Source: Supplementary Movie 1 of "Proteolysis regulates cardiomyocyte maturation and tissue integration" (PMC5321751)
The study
The authors ask what the E3 ubiquitin ligase gene asb2b does in heart muscle cells (cardiomyocytes), using zebrafish asb2b mutants, transgenic reporter lines, cell transplantation and cultured rat cardiomyocytes.

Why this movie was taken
It is the wild-type control for a comparison of cardiac calcium activity with asb2b mutants. The embryo carries Tg(myl7:gCaMP), a calcium sensor made only in cardiomyocytes (brighter when calcium rises). It was injected at the one-cell stage with a tnnt2a morpholino to stop the heart contracting, so that calcium could be imaged without beating. It was imaged live at 50 hours post fertilization on a spinning disk confocal microscope with an sCMOS camera. There is one panel. The signal is in false colour, apparently from dark purple (low) through blue, green and yellow to red (high), but no colour key is given. There are about 70 frames; the frame interval, scale and orientation are not stated, and no structures are labelled.

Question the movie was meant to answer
How does the calcium signal behave over time and across the wild-type heart, as a reference for the mutant?

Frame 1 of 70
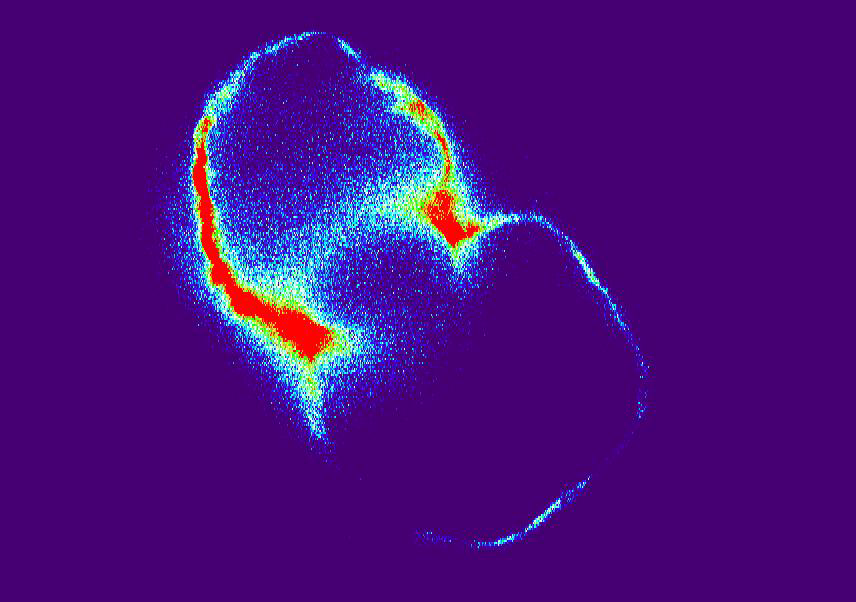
This is a 50-hour zebrafish heart, seen in section as two chambers, each walled by a thin sheet of cardiomyocytes. I read the smaller, thicker-walled chamber as the ventricle and the larger, thread-thin one as the atrium, with the atrioventricular canal at the constriction between them. These are inferences, since nothing is labelled.

In zebrafish hearts at this age, pacemaker cells at the atrial inflow fire first, gap junctions carry the action potential through the atrium, the canal slows it, and the ventricle follows (PMC5747520, PMC2430899). Depolarization opens L-type calcium channels, and the calcium that enters normally drives contraction. Without troponin T from tnnt2a the myofilaments cannot respond, so calcium can cycle while the wall stays still. The movie will show the order, spread and recovery of those transients in wild type.

Now the gCaMP signal is strongest in the ventricular wall, especially along one side and at both corners beside the canal, and weaker at the pole furthest away. The atrial wall is faint and patchy, but still lit. This would fit a ventricle still being activated while the atrium recovers, but a single frame cannot separate an advancing wave from a receding one. Thicker muscle and more sensor per cell would also brighten the ventricle, so only change over time will settle it.

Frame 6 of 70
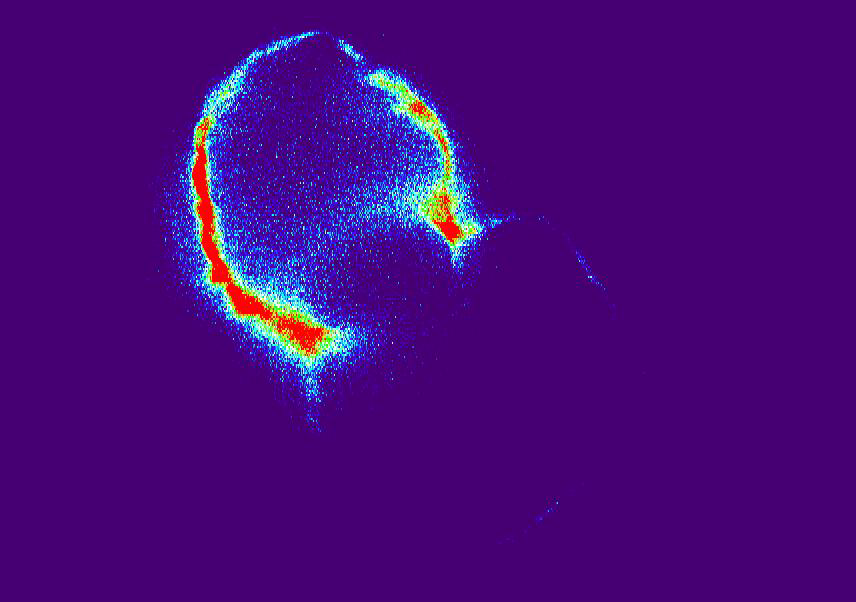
Both chambers are now clearing calcium, with the atrium ahead of the ventricle. The atrial gCaMP signal falls in every frame until its wall almost disappears, so it entered the movie already in the tail of its transient. Ventricular cardiomyocytes instead rise slightly to a peak around frame 3, including toward the pole far from the canal, and then decline. This lag supports atrium-to-ventricle activation, although the upstroke itself has not been seen.

Within the ventricle, the signal shrinks visibly at both corners beside the canal, while the long side wall stays at the top of the scale, where saturation could hide an early fall. Earlier activation near the canal or faster local removal could explain this.

The decay probably reflects closing L-type channels plus calcium removal by SERCA and the sodium-calcium exchanger, smoothed by the sensor's slow release of calcium. The walls keep their shape, so these changes are not contraction artefacts.

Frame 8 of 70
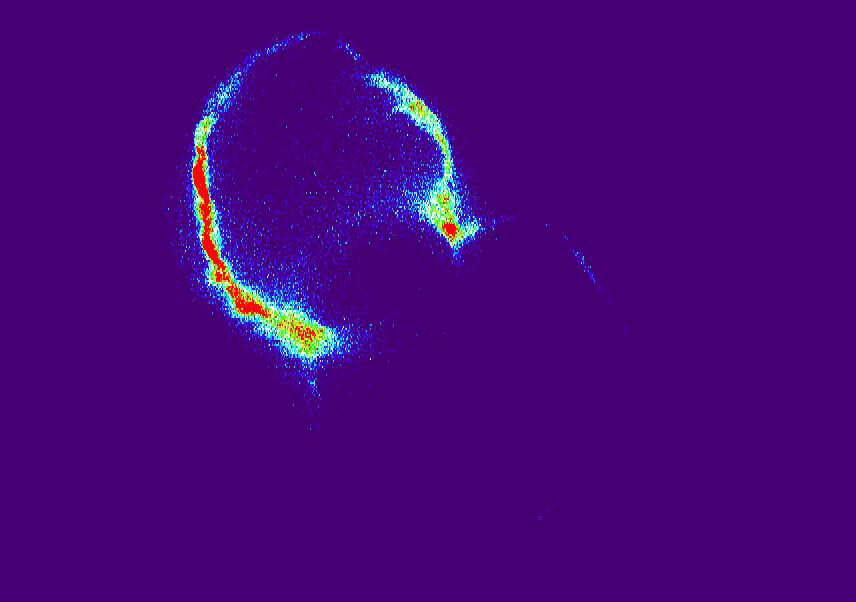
The ventricular cardiomyocytes keep clearing calcium, and they now do so along the whole wall at once. The gCaMP signal falls together at both corners beside the canal, along the opposite side and at the far pole, which is nearly dark by frame 8. No dark edge travels through the muscle. The haze over the chamber fades in step. It is probably out-of-focus light from the walls above and below, so those cells seem to be recovering too.

The long side wall is thinning and breaking into separate patches at the top of the scale, so saturation was hiding at least part of its fall. This weakens the earlier hint that the corners recover first, because the brightest segments would leave the ceiling last even if all cells decayed at the same rate.

The fall is gradual, as expected when SERCA and sodium-calcium exchange remove calcium cell by cell, whereas activation spreads through gap junctions. The atrium is almost at the display floor, with only faint traces and no new beat.

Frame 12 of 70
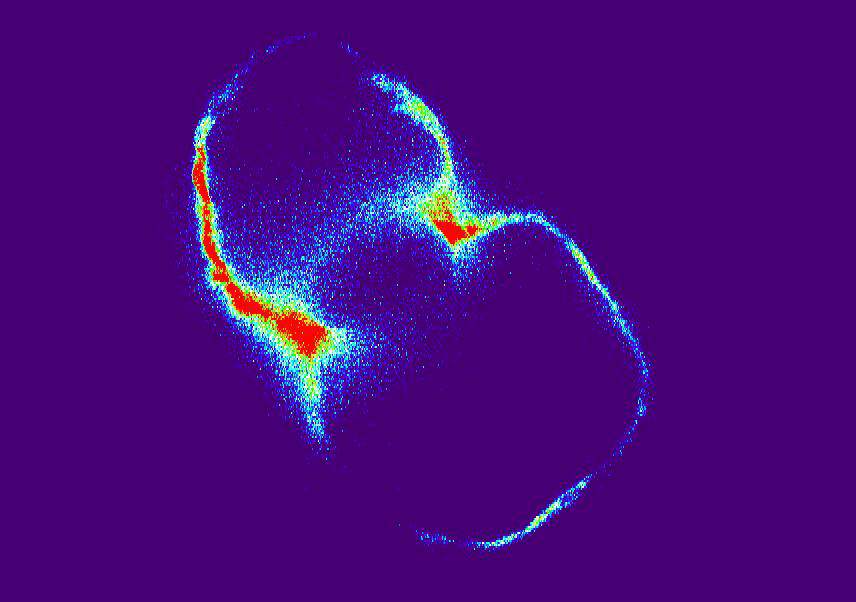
A new beat begins in the atrium and reaches the atrioventricular canal, giving the first direct view of the activation order. Atrial gCaMP first rises along the outer curve at frame 9, and by frame 10 most of the visible wall is lit, while ventricular cardiomyocytes are still clearing calcium. Both canal corners brighten clearly at frame 11 and reach the top of the scale by frame 12, as does the adjoining ventricular wall. The far ventricular pole is still dim, so the new rise has not visibly reached it.

This order supports the atrium-to-ventricle conduction inferred earlier, with a lag of about two frames, probably reflecting slow canal conduction. The haze between the corners rises with them, probably from canal muscle out of focus. Earlier activation near the canal again becomes a plausible reason for the corners' earlier recovery.

Within the atrium, the far patch follows the outer curve by a little under one frame, even between equally bright stretches of wall, so excitation probably enters this section along the outer curve. The pacemaker itself may lie outside the section. Much of the ventricular wall had not returned to the display floor, so its new transient starts on residual signal, from either calcium or slow sensor decay.

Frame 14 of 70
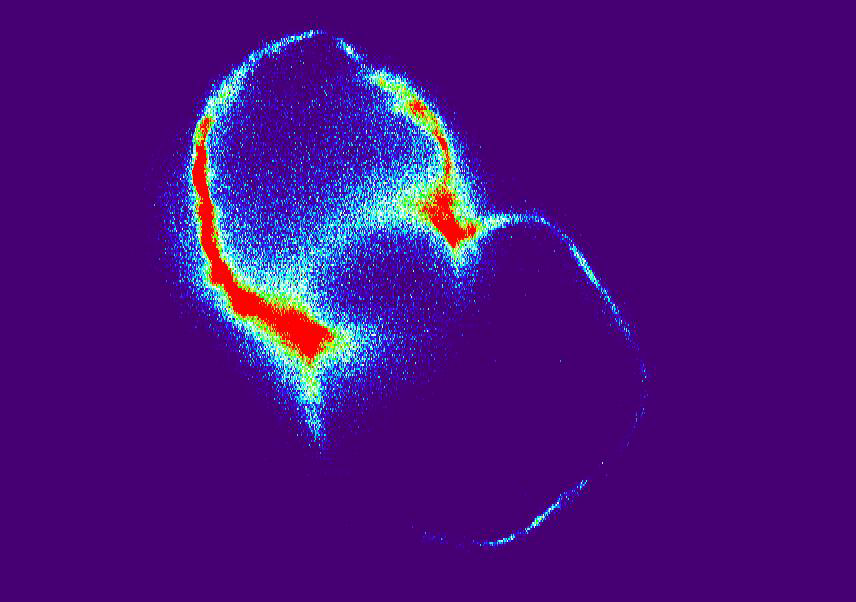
The ventricular calcium transient now reaches the whole chamber while the atrium recovers. The far ventricular pole, still dim at frame 12, brightens at frame 13 and forms a nearly continuous lit arc by frame 14. The thinner side wall also reaches the top of the scale in places, and the haze over the chamber rises, so out-of-focus ventricular cells are probably joining in. The canal corners led and the pole followed, about two frames apart at equal brightness. The long wall between them fits in the same order, because its middle was still losing signal at frame 11, when the corner beside it was already rising. Excitation therefore probably travels along this wall from the canal, as reported at 48 hours, when ventricular calcium spreads from the canal toward the outflow tract (PMC2430899). I cannot tell whether the far pole is the outflow end.

Atrial cardiomyocytes lose gCaMP signal along most of their wall, most completely in the part farthest from the canal, so the two chambers are in opposite phases. In a beating heart, this offset lets the atrium empty into a relaxed ventricle. The previous ventricular peak was near frame 3, so one cycle lasts at least 11 frames.

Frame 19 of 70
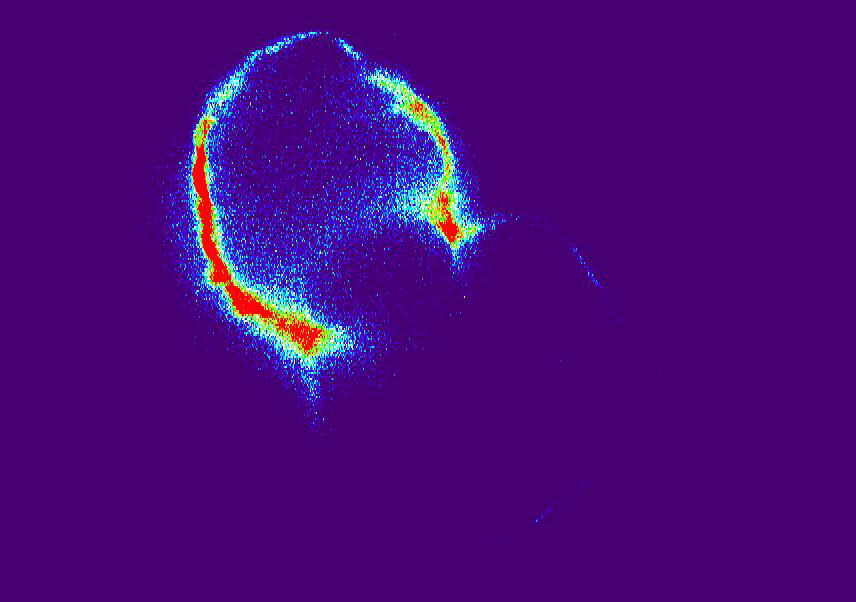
The ventricular cardiomyocytes complete their calcium rise and begin recovering, while the atrium clears almost completely. Ventricular gCaMP peaks near frame 16, when the far pole and the haze over the chamber are brightest, then falls through frame 19. Haze near the canal is already strong at frame 14, whereas haze over the ventricular body keeps building for two more frames. Because this haze is below the display ceiling, it supports canal-first activation better than the saturated walls do, although out-of-focus light still hides the wavefront's path.

Both canal corners lose top-of-scale signal by frames 18–19, but the thinner side wall and pole are dimming too, so recovery order remains unresolved. L-type calcium entry is probably waning, letting SERCA and sodium-calcium exchange dominate.

The previous peak, near frame 3, puts the cycle at about 13 frames. Frame 19 closely resembles frame 6 at the same phase, suggesting a repeatable beat even without contraction.

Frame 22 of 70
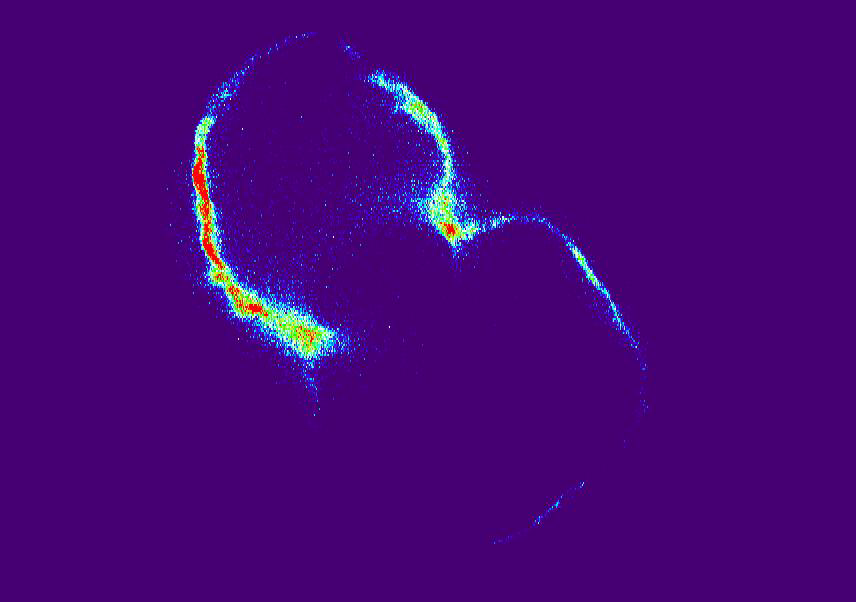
The atrium starts its next beat while the ventricle is still clearing calcium. Atrial gCaMP is barely visible through frame 20 and shows at most a hint of a rise at frame 21. By frame 22 the atrial wall is lit from the canal to its outer curve, with a separate patch on the far side. The segment that brightens first is also the one that stayed visible longest, so it probably carries more sensor or lies better in focus and need not be nearest the pacemaker. This upstroke comes 12–13 frames after the last, matching the ventricular cycle estimate and supporting one-to-one conduction for the beat just completed.

The canal corners have not yet risen, consistent with conduction delay. Ventricular decline slows from frame 19 to 22, as expected when SERCA and sodium-calcium exchange have less calcium to remove, although slow sensor unbinding would look similar. The pole is nearly dark, while part of the long side wall remains at the display ceiling, so brightness still cannot rank regional recovery rates.

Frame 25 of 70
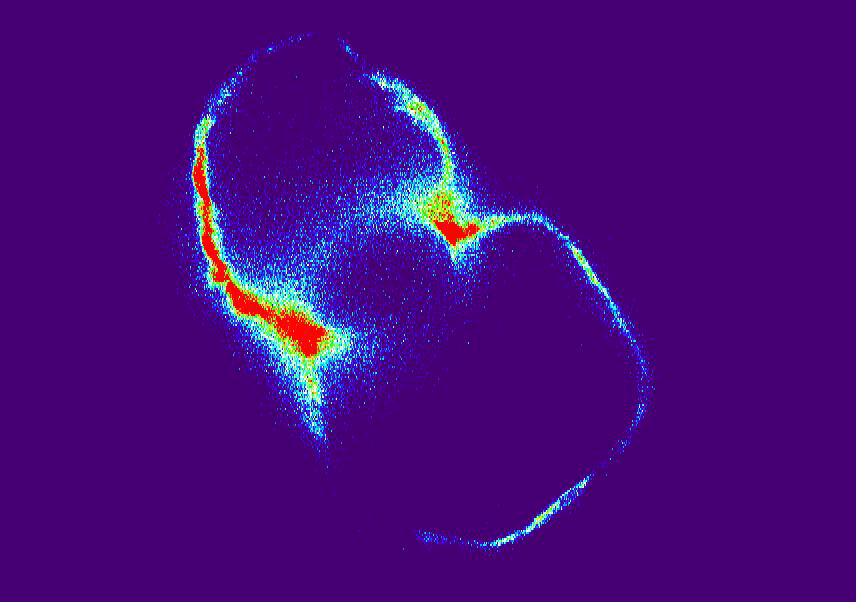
The next impulse crosses the atrioventricular canal and enters the ventricle, with the canal again ahead of the long ventricular wall. Atrial cardiomyocytes light almost all of their visible wall by frame 23, with only the atrial side of one canal corner joining them. Both corners rise clearly at frame 24, while the long side wall is still losing top-of-scale gCaMP signal. That wall turns upward only at frame 25, and the far pole and thinner opposite wall have barely changed. Neighbouring muscle falling while the canal rises is hard to explain by brightness alone, so canal-first activation is now better supported than at frame 14, probably carried cell to cell through gap junctions.

The band of haze joining the corners probably comes from out-of-focus canal muscle activating with them. The atrial outer curve dims slightly by frame 25, suggesting recovery has begun. The canal rise comes about 13 frames after the last, with a similar two-frame delay, so conduction timing looks repeatable.

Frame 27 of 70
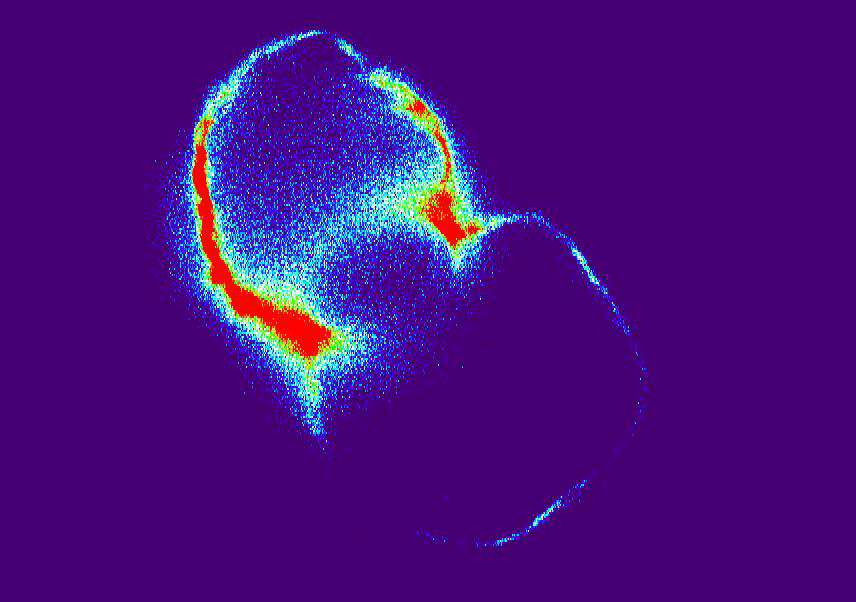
The ventricle is now recruiting its remaining muscle while the atrium recovers. The opposite ventricular wall, barely changed at frame 25, gains gCaMP signal at frame 26 and reaches the top of the scale in places by frame 27. The far pole rises only slightly at first, then forms a nearly continuous lit arc. Haze over the ventricular body also builds after the canal band was already bright, so out-of-focus cells probably follow the same canal-to-pole order.

Atrial cardiomyocytes dim steadily, and the thin part of the outer curve is almost dark about four frames after it was fully lit. This does not show that atrial transients are shorter. The far ventricular pole, which is about as dim as the atrial wall, also fell to a fifth of its signal within four frames of its frame 16 peak. The saturated ventricular walls seem to last longer partly because bright muscle takes longer to fade from view. Atrial muscle beside the canal stays lit longest, perhaps from later activation, slower recovery or glow from the bright corners.

Frame 27 closely matches frame 14, again giving a 13-frame cycle.

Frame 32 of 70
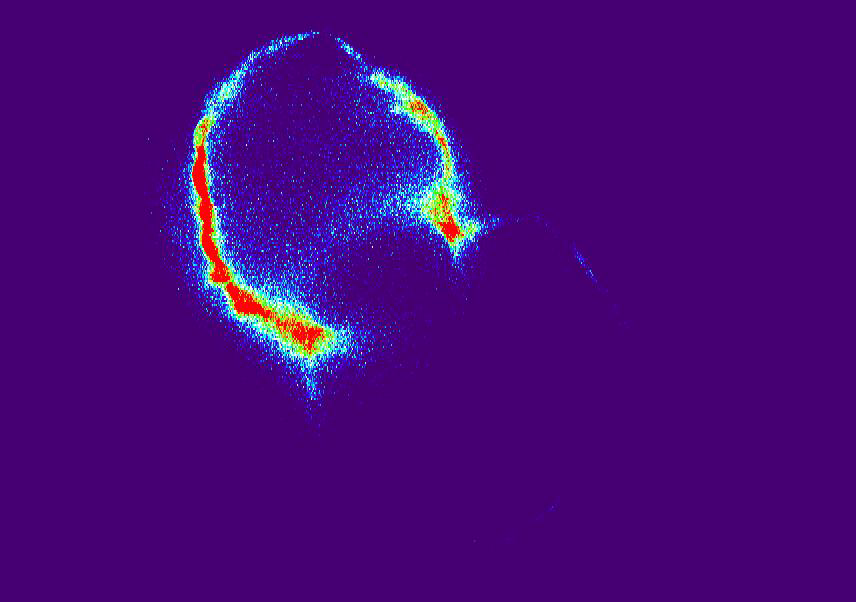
The ventricular cardiomyocytes finish their calcium rise and turn to recovery, with the canal apparently turning first. Ventricular gCaMP peaks near frame 29, when the far pole, opposite wall and chamber haze are about brightest. By then the haze joining the canal corners is already weakening and the corner beside the opposite wall is starting to shrink. Because that haze lies below the display ceiling, its early fall is better evidence than the saturated walls for canal muscle recovering first, probably because it was activated first. The lead is only about one frame, and out-of-focus light mixes the regions.

From frame 30 the whole ventricle declines together, presumably as SERCA and sodium-calcium exchange outpace waning calcium entry. The long side wall stays largely saturated, so its decay is still hidden. Atrial muscle clears to faint traces, with no new beat yet.

Peaks near frames 3, 16 and 29 now give two successive 13-frame intervals, so the non-contracting wild-type heart keeps a steady rhythm at this sampling.

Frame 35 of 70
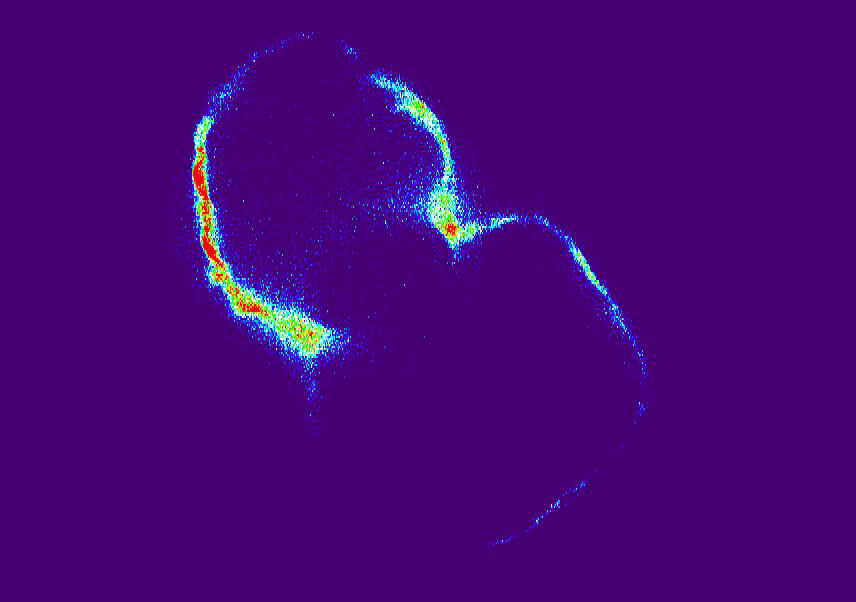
The atrium fires its next beat while the ventricle is still recovering. Atrial gCaMP stays near the display floor through frame 33, shows at most a hint of a rise at frame 34, and by frame 35 lights the wall from the canal around the outer curve, with only a faint start in the separate far patch. The outer curve is then well over half-way to its peak and the patch about one seventh, so atrial activation again reaches the patch a little under one frame later. Gap-junction spread through the atrium is therefore fast but just resolvable, although the pacemaker remains unlocated. The upstroke comes 13 frames after the one at frame 22, so atrial pacing is as regular as the ventricular peaks.

At the canal, atrial muscle brightens right up to one corner while the ventricular side of that corner keeps fading. This sharp difference in phase suggests the delay arises at the canal itself, probably through weakly coupled, slowly conducting cells.

Ventricular cardiomyocytes lose calcium more slowly by frame 35, and the pole is nearly dark. The long side wall finally breaks into smaller saturated patches, showing that it too is recovering.

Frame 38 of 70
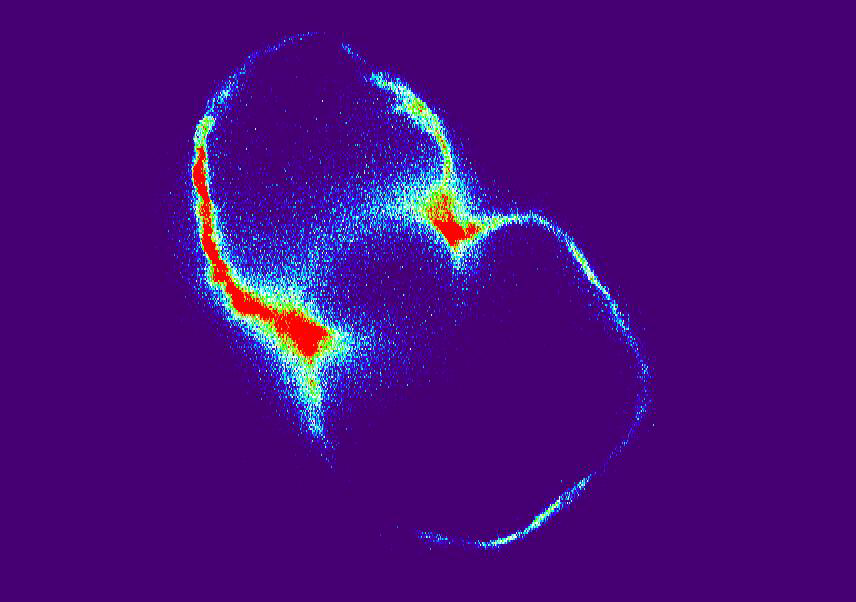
The impulse crosses the atrioventricular canal for a third time and begins to recruit the ventricle. Atrial cardiomyocytes light almost their whole visible wall by frame 36, when the canal corners show only a small rise, mostly on their atrial side. Both corners gain gCaMP signal strongly at frame 37, yet the long side wall farther from the canal stays low until frame 38, then saturates along much of its length. The opposite wall and far pole have barely changed.

Clear canal rises at frames 11, 24 and 37 show that conduction is as regular as pacing, with one ventricular response per atrial beat.

The short strip of atrial muscle beside the long-wall corner keeps brightening to frame 38, while the outer curve is already dimming. Late activation in slowly conducting canal-border cells could explain this, though glow from the corner may contribute. The curved haze joining the corners strengthens with them, suggesting they are two cuts through one ring of canal muscle that activates nearly together.

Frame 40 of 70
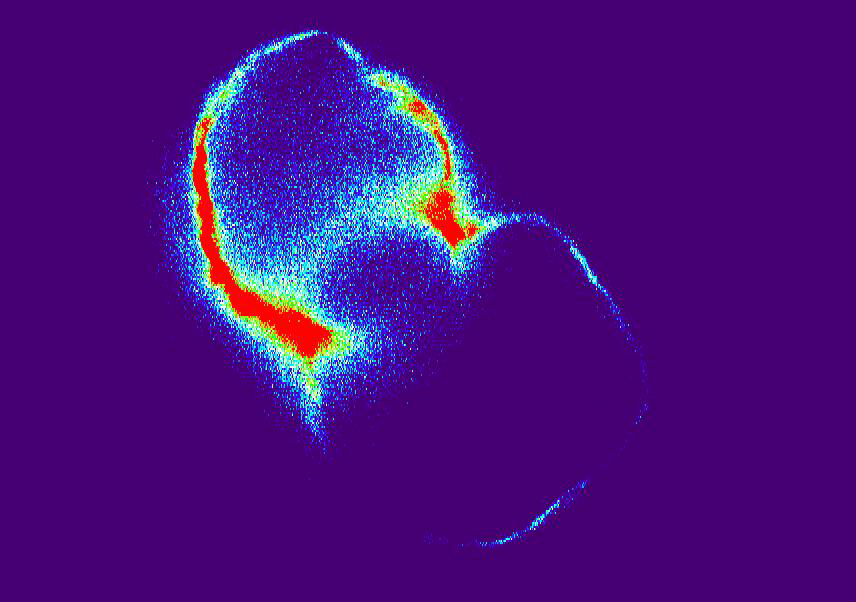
The ventricle finishes recruiting its muscle while the atrium recovers. The far pole goes from faint traces to a nearly continuous lit arc by frame 40, and the opposite wall reaches the display ceiling in a small spot at frame 39, then in a streak beside the canal. The out-of-focus haze over the chamber also builds well after the canal band. This is the third canal-then-pole sequence, but within the opposite wall separate segments rise together, so differences in sensor or wall thickness may decide which saturates first. Each region climbs over several frames, probably because calcium keeps entering through L-type channels after the action potential has arrived.

The atrial outer curve is almost dark. The atrial strip beside the long-wall corner now dims too, although the glow around that corner grows. This weakens glow as its main source and supports a late transient in the strip's own canal-border cells.

Frame 40 closely matches frames 14 and 27, so wild-type conduction repeats beat after beat.

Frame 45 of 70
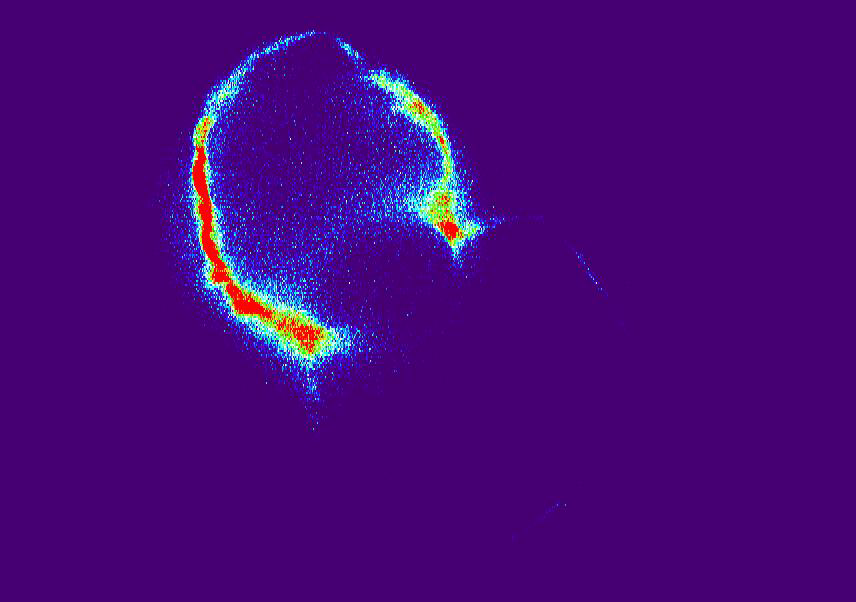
The ventricle passes its fourth calcium peak and turns to recovery while the atrium falls close to the display floor. The far pole and opposite wall are brightest near frame 42, 13 frames after the last peak. Between frames 41 and 42, the saturated stretch of the opposite wall still extends while its canal corner shrinks slightly and the band joining the corners loses contrast. Muscle gaining signal beside muscle losing it is hard to explain by brightness alone, so canal-first recovery gains support.

The recovery lead is smaller than the activation lead. Canal muscle rose about two frames before the pole, but both pass half of their peak on the way down near frame 44. At matched brightness, canal signal stays raised for about six frames and pole signal for four to five, so pole cells probably have shorter transients, although stray light between regions could blur their recovery together.

From frame 43 the whole ventricle declines, and by frame 45 the canal end of the long wall breaks up while its middle stays saturated.

Troponin is normally a major calcium buffer, so losing troponin T may alter these decay rates. They are best compared with equally treated mutants, not beating hearts.

